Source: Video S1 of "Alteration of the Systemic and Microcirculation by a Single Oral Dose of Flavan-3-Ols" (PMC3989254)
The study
The authors give rats a single oral dose of flavan-3-ols (cocoa polyphenols, 10 mg/kg) or distilled water through a gastric tube, and measure the small-vessel circulation of skeletal muscle, blood pressure and heart rate.

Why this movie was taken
It is the baseline recording, before flavan-3-ols are given; a companion movie is taken 5 min after dosing. The cremaster muscle of a male Wistar rat under urethane anaesthesia is spread over a plastic chamber, superfused with Krebs-Ringer buffer at 37°C and lit from below with a halogen lamp. It is an intravital colour video in transmitted light, single panel, with no fluorescent marker described. The authors use such videos to follow red blood cells in arterioles (15-20 µm inner diameter) and to count capillaries. The printed clock reads about 15:11:05 to 15:34:54, which fits minutes, seconds and hundredths (about 23.5 s, matching 705 frames at 30 per second); its zero point is not stated. No scale bar.

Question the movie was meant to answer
What does blood flow through the vessels of the cremaster muscle look like before treatment?

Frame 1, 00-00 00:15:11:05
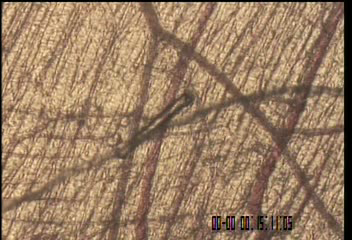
The cremaster is a thin sheet of striated muscle whose arterioles feed capillaries lying between the fibres, and venules collect the blood. Smooth muscle around the arterioles sets their diameter, and so how much blood reaches each capillary group; it balances sympathetic noradrenaline, which constricts or dilates depending on the receptor engaged, against its own myogenic tone, tissue metabolites and endothelial nitric oxide. How far resting muscle can recruit idle capillaries is debated: in resting rat spinotrapezius about 87% of capillaries already carried red cells (PMC8087980), so extra delivery may come mainly from faster flow. The experiment asks whether one oral dose of flavan-3-ols shifts this balance; this recording gives the undosed reference.

The muscle is at rest, its fibres in parallel, slanting rows, and its larger vessels hold blood: haemoglobin absorbs the transmitted light, so filled lumens stand out as dark or reddish bands. Several broad bands run roughly along the fibres, while a branching vessel cuts obliquely across them. The broader, redder ones are probably venules and the oblique one perhaps an arteriole, but only flow direction would settle this. Fine lines between fibres could be perfused capillaries or simply fibre edges. The sharp-edged rod and blurred strand near the centre lack a clear blood column and may not be vessels. One still cannot show whether blood is moving.

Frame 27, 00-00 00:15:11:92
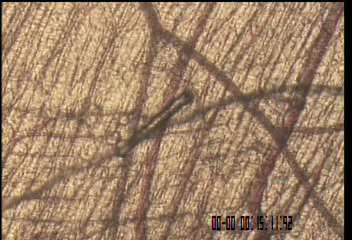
The oblique vessel is working as an arteriole: its red-cell pattern streams toward the bend and on past it, and a second stream leaves at the bend down the browner, fibre-parallel vessel. One vessel dividing its flow between two outlets is how arterioles distribute blood, whereas venules collect it. Upstream, the pattern advances about 20 vessel widths per second, or roughly 0.3-0.4 mm/s if this arteriole is in the authors' 15-20 µm range; the branch carries its cells a little over half as fast. Paler and darker patches in the column are therefore passing differences in red-cell density. The out-of-focus grey strand shows no such movement and is not a blood-carrying vessel, perhaps a nerve or connective tissue.

The arterioles hold their calibre over these 0.9 s, but smooth muscle usually resets tone over seconds, so this says little about slower oscillations.

Near the end the whole sheet starts to slide as one piece, by about a seventh of the arteriole's width. Fibre spacing is unchanged, so the visible fibres are not contracting.

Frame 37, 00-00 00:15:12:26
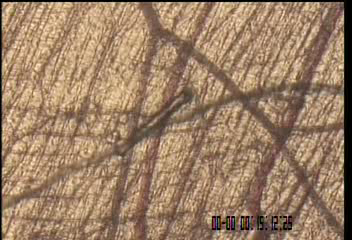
Blood keeps streaming through the arteriolar tree while the muscle sheet slides beneath the objective. The sheet moves by a further eighth or so of the oblique arteriole's width over these 0.34 s, with every fibre and vessel displaced alike, so nothing in view shortens. That makes contraction of these fibres unlikely; a pull from outside the field, such as a twitch elsewhere or a deep breath, could do it, as could a nudge to the chamber. In the oblique arteriole, its fibre-parallel branch and the vessel leading sideways from the far crossing, the red-cell pattern still travels away from the bend at about the same speed as before, so the displacement did not stall delivery.

In other urethane-anaesthetised rats the heart beat about 7.5 times a second (PMC8544839), so two or three pulses should have passed. No vessel visibly swells and recoils with them, probably because the pressure wave is small at this level.

The darkest patch, at the crossing with the wide red vessel, is where light passes through overlapping blood columns; that overlap alone does not show a connection.

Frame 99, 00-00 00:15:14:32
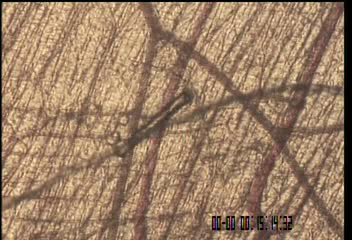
Two classes of vessel now separate by how their blood moves. In the oblique arteriole and its branch red cells stream quickly, while in the redder, fibre-parallel vessels the grain creeps along about ten times more slowly than in the upstream arteriole. That slow movement in equally wide or wider vessels fits venules, where pressure is low; it is also why their cells look grainy while the arteriolar column blends smoothly. The redder vessel passing the rod runs beside the arteriole's browner branch as a probable arteriole-venule pair, with blood in both heading the same way.

Some fine lines between the fibres are perfused capillaries: pale and dark bands, probably plasma gaps and red-cell groups, travel along them. A line crossing the fibres near the round bodies also carries blood, slowly, toward the far side of the muscle from the rod. The round bodies stay put and may be fat cells or droplets.

Vessel calibre does not change over these 2.06 s. After a last small shift, the sheet drifts about halfway back along its path, which looks like elastic recoil after a tug.

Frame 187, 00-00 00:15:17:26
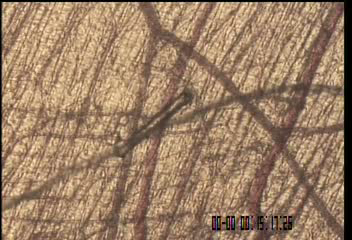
The redder vessel passing the rod behaves as a venule: fine vessels bring red cells into it from the muscle beside it, one just before the rod and one at the rod's tip. Streams that converge on a slow, wide channel are how venules drain capillaries, the opposite of the dividing flow in the oblique arteriole. The venule is also broader after its crossing with the arteriole than before it, as expected where tributaries join.

The arterioles and venules keep their calibre over these 2.9 s. In the arteriole's fibre-parallel branch, denser and paler stretches of the blood column pass the whole visible length below the rod in under a second, so the paler patches are real variations in red-cell content being carried downstream. Arteriolar speed stays about the same, which suggests that the pressure driving flow is steady too.

In other skeletal-muscle preparations, spontaneous vasomotion can cycle over several to tens of seconds, so the six seconds watched so far cannot exclude it.

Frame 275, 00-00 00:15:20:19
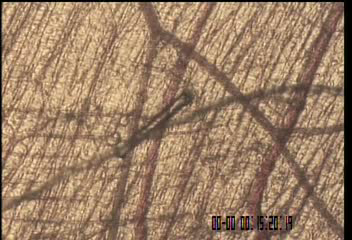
Capillary flow is uneven but continuous: soon after the start of this interval, one capillary running along the fibres toward the oblique arteriole's crossing with the strand shows a long pale gap followed by a dense train of red cells, together travelling along it for about a second. Capillaries are so narrow that red cells pass in trains separated by plasma, so oxygen delivery to the neighbouring fibres fluctuates as these trains go by. A few capillaries between the oblique arteriole and the wide red vessel carry cells the opposite way along the fibres. Such countercurrent neighbours could even out oxygen along a fibre, although nothing here measures oxygen.

The larger vessels hold their calibre over these 2.9 s and the arteriolar streams keep their direction and speed. Nine seconds without a sustained diameter change suggests stable tone, though a slow or shallow cycle could be missed.

The sheet gives a brief half-sized nudge compared with the small steps before and returns. In other exteriorised cremasters, leukocytes often roll along venular walls; none can be distinguished here.

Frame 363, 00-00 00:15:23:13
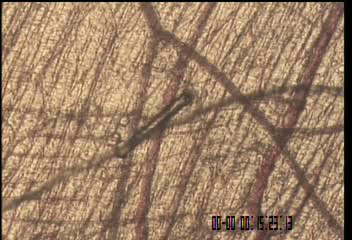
The fine line that crosses the fibres near the round bodies shows its flow most clearly now: a dense group of red cells with a paler gap behind it moves along the line, away from the rod, for about two and a half seconds. It is therefore a perfused microvessel rather than a connective-tissue strand, probably a terminal arteriole or a cross-link between capillaries. At roughly 40 µm/s, on the same assumed scale, it is about eight times slower than the upstream arteriole, as expected where flow spreads over many small channels.

The larger vessels keep their calibre over these 2.9 s, so the 12 s watched so far cover a faster vasomotion cycle but not a slow one. Arteriolar streams run on unchanged, while the grain in the wide red vessel at the far crossing creeps slightly more slowly than at the start.

The bath matters to this baseline: in mouse cremaster, high oxygen tension constricts arterioles strongly, from about 33 to 11 µm (PMC3663688). The bath oxygen is not stated here, so resting calibre may differ from that in undisturbed muscle.

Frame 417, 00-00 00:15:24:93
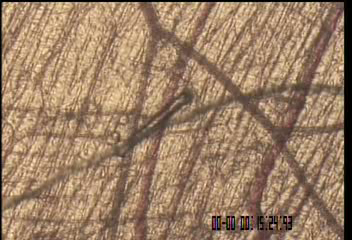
Flow in the wide red vessel at the far crossing is slowing: its grain now creeps at about 60% of its starting speed upstream of the crossing, while the other venule and the arterioles change little. A change confined to one drainage path points to something local, such as more resistance downstream or less inflow from its own capillaries; clumping of red cells is another possibility, and none of these can be seen directly. Its calibre is steady, so it has not constricted here; the slimmer, crisper look beyond the strand goes with the sharpness of the whole image.

The side vessel at this crossing carries red cells quickly away from it, so it is an arteriolar-type channel. Yet the oblique arteriole's speed and width are the same just before and after the crossing, so the arteriole does not visibly give up blood there, and the side vessel's source remains unclear.

In the last fifth of a second the sheet begins to slide again as one piece, by about a seventh of the arteriole's width. The slowing was already present before this.

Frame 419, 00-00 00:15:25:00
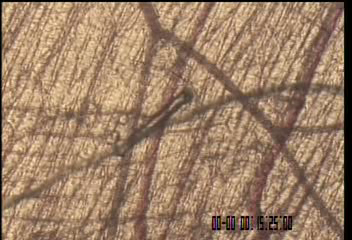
The muscle sheet is sliding quickly now, yet blood keeps flowing through it. In only 0.07 s, the whole field moves by about a sixteenth of the oblique arteriole's width, with fibres, vessels and out-of-focus strand displaced together and fibre spacing unchanged. A visible twitch of these fibres would shorten or bunch them, so the pull probably comes from outside the field. It is a single event rather than a beat-by-beat motion, which makes ordinary breathing a poor explanation; a deep breath, a distant muscle twitch or a knock to the chamber remain possible.

Once the slide is allowed for, the red-cell patterns in the oblique arteriole, its fibre-parallel branch and the side vessel have advanced downstream by the same distance as in earlier intervals of this length. The displacement therefore neither stalls nor reverses arteriolar flow. Smooth muscle is too slow to reset tone this quickly, and calibre is unchanged.

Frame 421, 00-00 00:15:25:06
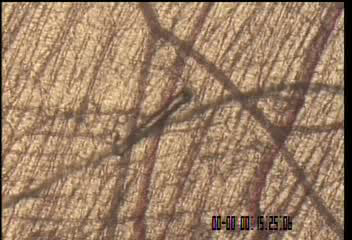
The slide of the muscle sheet speeds up, carrying it a further tenth or so of the oblique arteriole's width in 0.06 s, now as much across the fibres as along them. All parts of the field again move alike, so the tissue is being carried rather than deformed. Fine detail in fibres and vessels softens together, as expected when tissue moves during exposure or passes slightly out of focus, so the blur is no sign of emptying or constriction.

Red cells still advance downstream in the arteriolar vessels at near their usual speed, which shows that inflow continues during the displacement. The venules remain filled; their blood creeps too slowly for its movement to be measured in so short a time.

The vessels keep their calibre within the limits set by this blur, and no wall is seen to swell and recoil.

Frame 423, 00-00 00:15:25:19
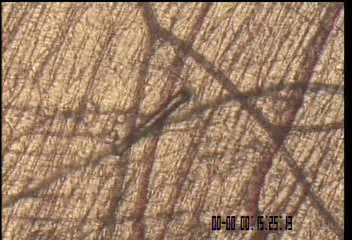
The sheet is still sliding, by another tenth of the oblique arteriole's width in about 0.07 s (the clock reads 15:25:13), and the motion is now mainly across the fibres. The change of direction, from along the fibres at first to across them now, fits an outside pull or a shift of the whole preparation better than shortening of these fibres, which would act along their own length.

The arteriolar blood columns still carry their pattern forward and never backward, though the blur of the slide makes speed uncertain over so short a step. The oblique arteriole, its branch, the side vessel and the venules stay filled at the same calibre. The venule below the rod looks slightly crisper and more even, but the fibres and round bodies sharpen with it as the tissue comes back toward focus, so this is not evidence of more red cells arriving.

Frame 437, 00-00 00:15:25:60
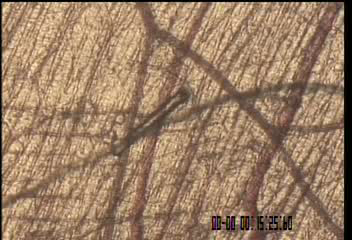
The slide ends and the muscle comes to rest in a new position. Most of this interval's movement, a little more than a tenth of the oblique arteriole's width across the fibres, happens at the start, and then the tissue nearly stops. Fibres and vessels keep their spacing, so the field was displaced without being stretched. A breathing movement would be expected to reverse within each breath, and this shift across the fibres has not.

Blood flow passes through the event undisturbed: red cells stream down the oblique arteriole, its fibre-parallel branch and the side vessel at their usual speeds over this 0.47 s, and no vessel narrows or empties. Flow so steady during the disturbance suggests that neither driving pressure nor arteriolar tone changed.

The columns look a little browner at the end. Haemoglobin does darken as it gives up oxygen, but a real fall in saturation would be unlikely to reach several separate vessels together this fast, and the fibres change tint as well, so the image colour probably shifted.

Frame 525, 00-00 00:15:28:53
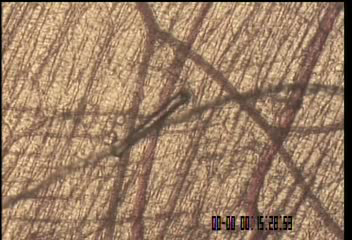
The arterioles deliver as before: over these 2.9 s red cells stream along the oblique arteriole and into its fibre-parallel branch with unchanged speed and calibre, and fine capillaries still carry trains of cells. The muscle drifts slowly part of the way back along its fibres but hardly back across them, so the earlier slide has left the sheet in a slightly different place.

The wide red vessel at the far crossing now carries its blood at only about half its starting speed, although its calibre has not changed. The other venule has slowed only slightly, and the arterioles not at all. Because the slowing began before the slide, the movement did not start it, though a changed pull on the vein downstream might help to maintain it. Flow can therefore drift within seconds in one vessel while diameters stay constant, so calibre alone is an incomplete baseline.

About 17.5 s have passed without a sustained tone change, so any vasomotion is slow, shallow or absent. Colour differences between vessels again vary together with image tint and do not report saturation.

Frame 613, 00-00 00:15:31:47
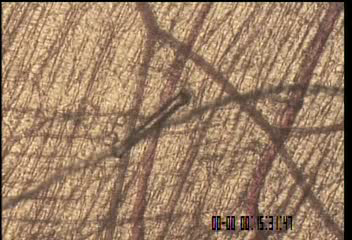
The arteriolar tree continues to distribute blood: early in this interval a paler stretch of the column travels down the fibre-parallel branch below the rod, and another pale gap passes along a capillary feeding toward the oblique arteriole's crossing with the strand. Gaps like these show that red cells arrive in uneven groups, as unequal sharing of cells at branch points would produce.

The line crossing the fibres near the round bodies still carries cells slowly away from the rod, which supports a terminal arteriole or cross-link supplying the capillaries along the fibres. A second reddish line nearby shows weaker and less consistent movement, so its perfusion is uncertain.

The wide red vessel keeps its halved speed without further slowing, and the other vessels run as before. Calibres are unchanged, bringing the watch to about 20 s without visible vasomotion. The sheet makes one more small step, about a tenth of the arteriole's width, again with fibre spacing preserved.

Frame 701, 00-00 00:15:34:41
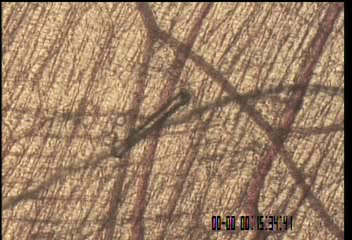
The resting circulation ends as a working, steady supply: over these 2.9 s red cells stream down the oblique arteriole, its fibre-parallel branch and the side vessel at the speeds seen at the start, fine vessels keep emptying into the venule passing the rod, and capillaries carry trains of cells. No vessel has changed calibre lastingly in about 23 s. Arteriolar tone therefore appears balanced, probably with constrictor drive and myogenic tone offset by nitric oxide and metabolites, none of which is measured here.

The wide red vessel at the far crossing is the exception, still moving at about half its starting speed with its calibre unchanged. The slimmer look beyond the strand is not constriction, since fibre edges sharpen with it.

The muscle is still and its fibres keep their spacing. As a reference, this steadiness covers only seconds; drift over the minutes before the next recording can be controlled only by water-dosed rats.

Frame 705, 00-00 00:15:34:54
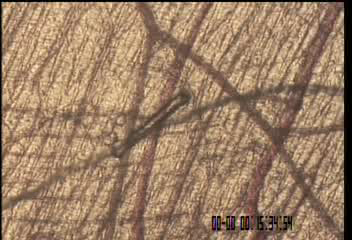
The microcirculation is still flowing in these last 0.13 s, roughly one heartbeat at the rate reported for other urethane-anaesthetised rats (PMC8544839). The red-cell pattern moves on downstream through the oblique arteriole, its fibre-parallel branch and the side vessel at the usual speed, and the venules stay filled, though their creep is too slow to measure in so short a time. Calibre and fibre spacing are unchanged.

The oblique arteriole's column turns patchier at the very end, but the patches have square edges and the surrounding muscle coarsens with them, so compression explains this better than red cells bunching or plasma gaps passing.

The circulation before dosing is thus an arteriole dividing its stream, capillaries carrying red cells along and across the fibres, and at least one slow venule collecting from fine tributaries. No visible vessel constricted, dilated or emptied in about 23.5 s, yet one venous-type vessel lost about half its speed, so flow and calibre need to be followed separately.

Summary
Arterioles in the cremaster set their diameter through smooth muscle tone and so share blood among capillaries lying between the muscle fibres; venules drain them. From 15:11:05 to 15:34:54 (about 23.5 s) this resting circulation was visibly flowing. Red cells streamed down the oblique vessel and divided at its bend into a browner, fibre-parallel branch, which identifies it as an arteriole. The redder vessel passing the rod carried blood about ten times more slowly and received fine tributaries, as a venule does. Capillaries along the fibres, and at least one line crossing them, carried trains of red cells and plasma gaps; a few neighbours ran in opposite directions. No larger vessel changed calibre lastingly. Arteriolar speed held steady, but the wide red vessel at the far crossing fell to about half its starting speed, mostly before 15:24:8, upstream of that crossing. The whole sheet slid twice without its fibres shortening, near 15:11:7-15:12:5 and 15:24:7-15:25:3; the second slide totalled nearly half the arteriole's width and did not interrupt arteriolar flow. The slides were isolated, so ordinary breathing is unlikely to explain them. Colour varied with image tint and says little about oxygenation.

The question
The movie answers the question well for direction and relative speed. Before treatment, blood flows continuously from the oblique arteriole into its branch, through capillaries, and slowly along the venules. If the oblique arteriole is 15-20 µm wide, as in the authors' arterioles, its red cells move at roughly 0.3-0.4 mm/s upstream, about half that in the branch, and 0.03-0.04 mm/s in the venule passing the rod; clear capillaries run at about 0.04-0.11 mm/s. These values rest on that assumed width because there is no scale bar. A long plasma gap and red-cell train pass along a capillary soon after 15:17:26, and another group crosses the fibres from 15:20:19 to about 15:22:7. The full number of perfused capillaries was not counted, and pulsation in speed was not resolved. Nothing here shows an effect of flavan-3-ols, because this is only the undosed baseline.

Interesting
First, the wide red vessel lost about half its speed at constant calibre while arteriolar speeds held. Higher resistance downstream, less inflow from its capillaries or red-cell clumping could do this. I am confident of the slowing, but not of its cause; a longer recording that follows the vessel downstream, with labelled red cells and leukocytes, would test it.

Second, the oblique arteriole's red-cell speed falls by more than half between the bend side and the far side of its crossing with the grey strand, with little change in width. Blood probably leaves by a branch hidden there, and this might also supply the side vessel, whose source is unclear. Confidence is moderate; focusing through the crossing or intravenous fluorescent dextran would reveal such a branch.

Third, no vasomotion is visible for 23.5 s. Tone may be steady, or urethane, bath oxygen or the short recording may hide oscillation; in mouse cremaster, high oxygen tension alone narrows arterioles about threefold (PMC3663688). I am fairly confident about the absence of large diameter changes, but not about the cause. Several minutes of wall tracking, with bath oxygen varied and a dilator added to reveal resting tone, would help.

